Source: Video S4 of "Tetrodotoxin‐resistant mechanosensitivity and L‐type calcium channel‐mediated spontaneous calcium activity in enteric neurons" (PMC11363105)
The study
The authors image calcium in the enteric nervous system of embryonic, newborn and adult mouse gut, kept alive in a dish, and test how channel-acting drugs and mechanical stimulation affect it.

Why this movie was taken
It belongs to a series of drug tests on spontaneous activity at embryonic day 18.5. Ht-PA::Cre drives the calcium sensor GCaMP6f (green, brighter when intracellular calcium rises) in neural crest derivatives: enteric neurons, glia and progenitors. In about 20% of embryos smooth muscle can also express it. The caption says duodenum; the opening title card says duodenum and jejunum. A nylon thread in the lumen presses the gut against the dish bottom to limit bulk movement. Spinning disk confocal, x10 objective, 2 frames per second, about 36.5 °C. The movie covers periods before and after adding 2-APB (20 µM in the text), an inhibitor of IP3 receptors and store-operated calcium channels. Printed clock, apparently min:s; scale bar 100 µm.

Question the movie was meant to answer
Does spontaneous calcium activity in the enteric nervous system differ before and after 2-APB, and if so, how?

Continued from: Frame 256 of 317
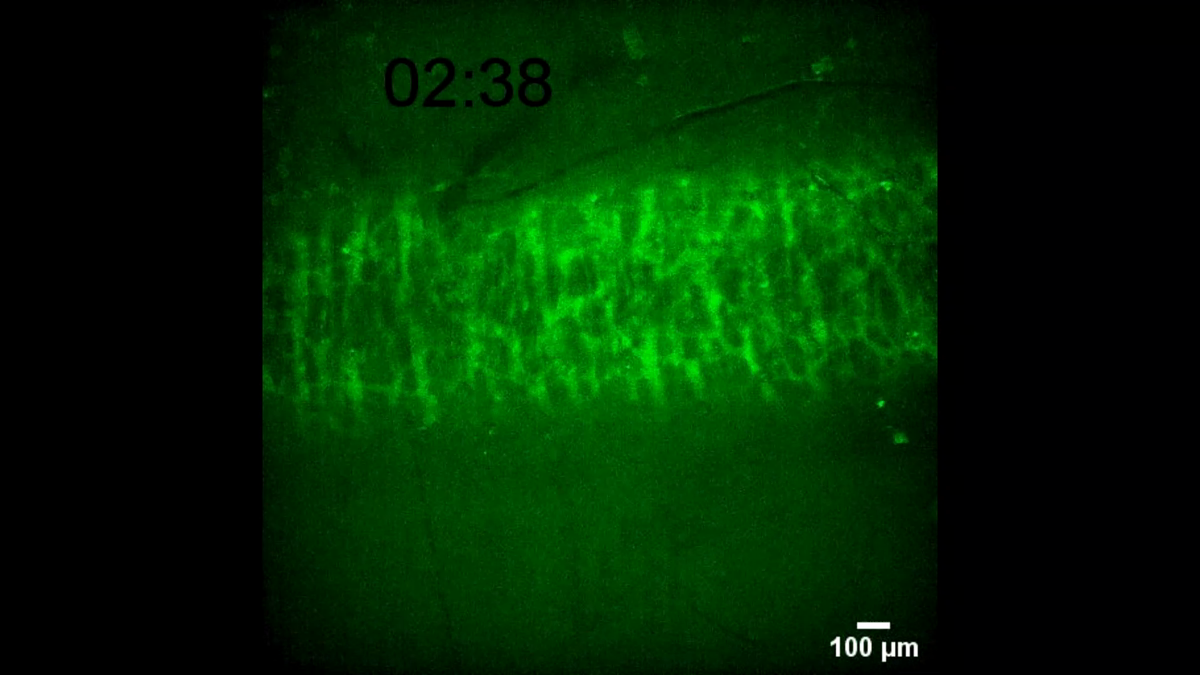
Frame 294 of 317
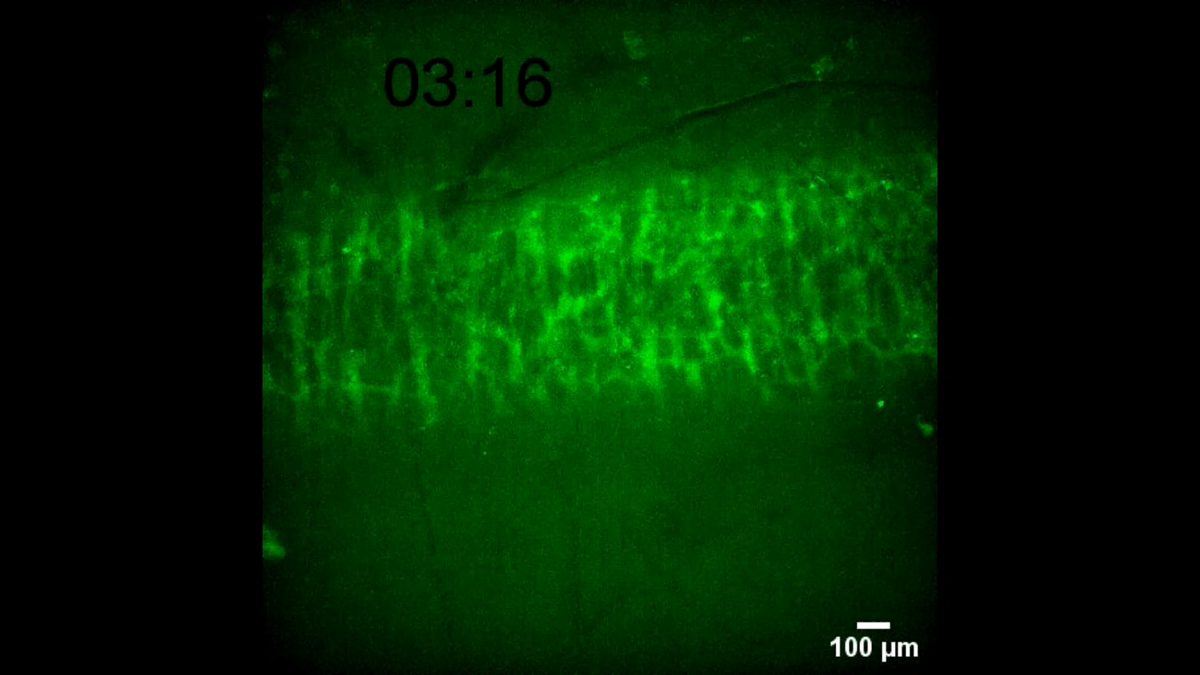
The plexus stays mostly at resting calcium for another 38 s, with one clear exception: a cell at the tip of a circumferential ganglion, at the gut's edge, switches on at about 3:05, stays bright for some 6 s and fades. A thin process elsewhere may flicker between 2:47 and 2:51, but it shifts as it does so. Activity is thus strongly reduced, not abolished, and the surviving rise has the same abrupt onset and multi-second decay as those at baseline. Seconds-long signals can therefore still occur in this dose of 2-APB, either because stores are only partly blocked or because spiking drives them.

The same ganglia keep similar GCaMP6f brightness, arguing against a large shift in resting calcium. The rhythmic wall movement continues, one cycle about every 27 s, passing along the gut at roughly 100 µm/s. That speed matches muscle calcium waves in younger mouse gut, about 50–100 µm/s along its length (PMC11458798), so the pacemaking and conduction behind contraction probably survive. The tip cell fires as a wave reaches it, as the earlier spot did, so stretch may trigger these rises, although two events are too few to show it. Decline with time in the dish remains possible.

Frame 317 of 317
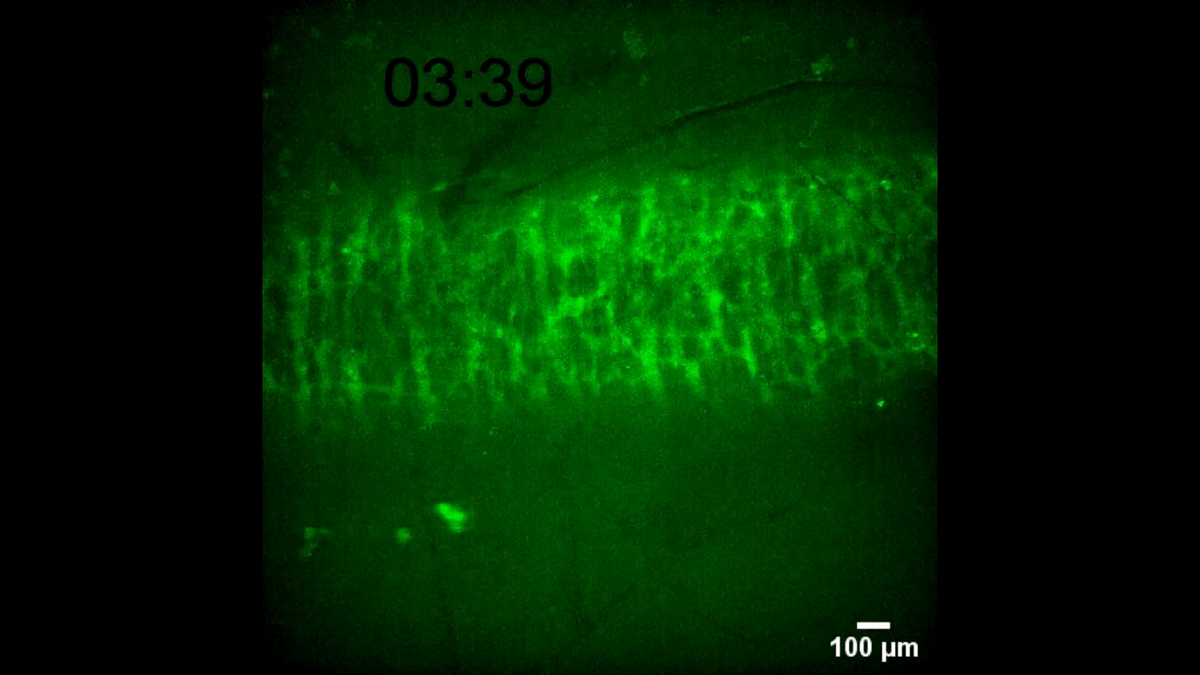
The plexus stays at resting calcium over these last 23 s, and no ganglion, strand or cell group clearly brightens and fades. The bright clump that appears drifts steadily through the bath outside the gut wall, so it is loose material and not a calcium transient. The same ganglia keep their GCaMP6f level, and the gut's edge completes a further cycle of its travelling wall movement.

The two conditions now span equal times, 99 s each: about two dozen local transients before 2-APB and only two clear ones in it. That supports the authors' view in part, since most of the activity depends on something 2-APB blocks, but the surviving events argue for strong suppression and not complete loss. In migrating crest cells at E11.5, a higher dose, 100 µM, halted calcium activity, which was taken to show IP3-sensitive stores at work (PMC12876838). None of this singles out Orai channels, because IP3 receptors, TRP channels and gap junctions could also be affected. The wall's rhythm continues, so a motionless gut cannot explain the quiet, although a changed pattern of strain might contribute. With no washout or vehicle control shown, decline over time also remains possible.

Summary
At E18.5, crest-derived neurons, glia and progenitors form a meshwork of ganglia and mostly circumferential strands within the gut muscle. Their calcium can rise through voltage-gated channels or through IP3-driven store release, with Orai channels refilling the stores; GCaMP6f reports the sum. At baseline (0:00–1:39) most cells stayed near rest, but somewhere in view a cell or small cluster fired every few seconds: about two dozen rises, each with an abrupt onset and a decay over roughly 3–12 s. They include two neighbours from 0:07 and 0:14, a branched patch from 0:41 to about 0:51, a ganglion cluster from 1:02 and four scattered cells at 1:17–1:20, one at a site that had fired at 0:35. None spread through the network, while the wall slid slowly lengthwise, by about 35 µm in all at one end. In 2-APB (2:00–3:39) the meshwork and its resting signal persisted, and only two clear transients occurred, at about 2:12 and 3:06. The slow sliding stopped, but a rhythmic wall movement travelled along the gut, about every 27 s at roughly 100 µm/s. Reduced store release or refilling probably explains most of the quiet; a motionless gut does not.

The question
Answered for this one gut. Spontaneous activity falls sharply but not to zero: about two dozen local transients before 2-APB (frames 84–183) against two clear ones over an equal 99 s afterwards (frames 218–317, at about frames 230 and 285). Ganglia keep similar resting brightness, so the change is in transients, with no large shift in resting calcium, and events as large as those at baseline would still have been detectable. This supports a role for IP3 receptors or store-operated entry but does not separate them or exclude TRP channels and gap junctions. At 20 µM, store-operated entry was only partly blocked in a cancer cell line (PMC7460636), so the survivors may reflect incomplete block. Incubation time is not given, no vehicle or washout is shown, and the clock advances one second per frame although the stated rate is two frames per second, so absolute durations and speeds depend on trusting the clock. Replicates with event counts are needed.

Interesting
First, the gut's edge moves rhythmically in 2-APB, with a travelling wave not detected at baseline. Its speed resembles muscle calcium waves in younger mouse gut (PMC11458798). I am confident of the rhythm, less sure that it is contraction rather than a calcium signal in muscle, and cannot say whether 2-APB caused it. Imaging wall outline in transmitted light before, during and after 2-APB, with and without nifedipine, would test this.

Second, both clear transients in 2-APB came as that wave reached the cell. Stretch might trigger the rare survivors, or it may be coincidence; confidence is low with two events. Calibrated stretch in 2-APB, with a calcium-insensitive reference fluorophore, would test it.

Third, the branched patch stayed bright for about 10 s, beside a strand and partly in a cell-poor gap, with neighbouring spots lighting over the seconds around it. It could be glia using store release, a repeatedly firing neuron or even a muscle cell. The event is clear, its identity unknown. Glia-restricted GCaMP, tetrodotoxin and staining of the same tissue afterwards would test this.

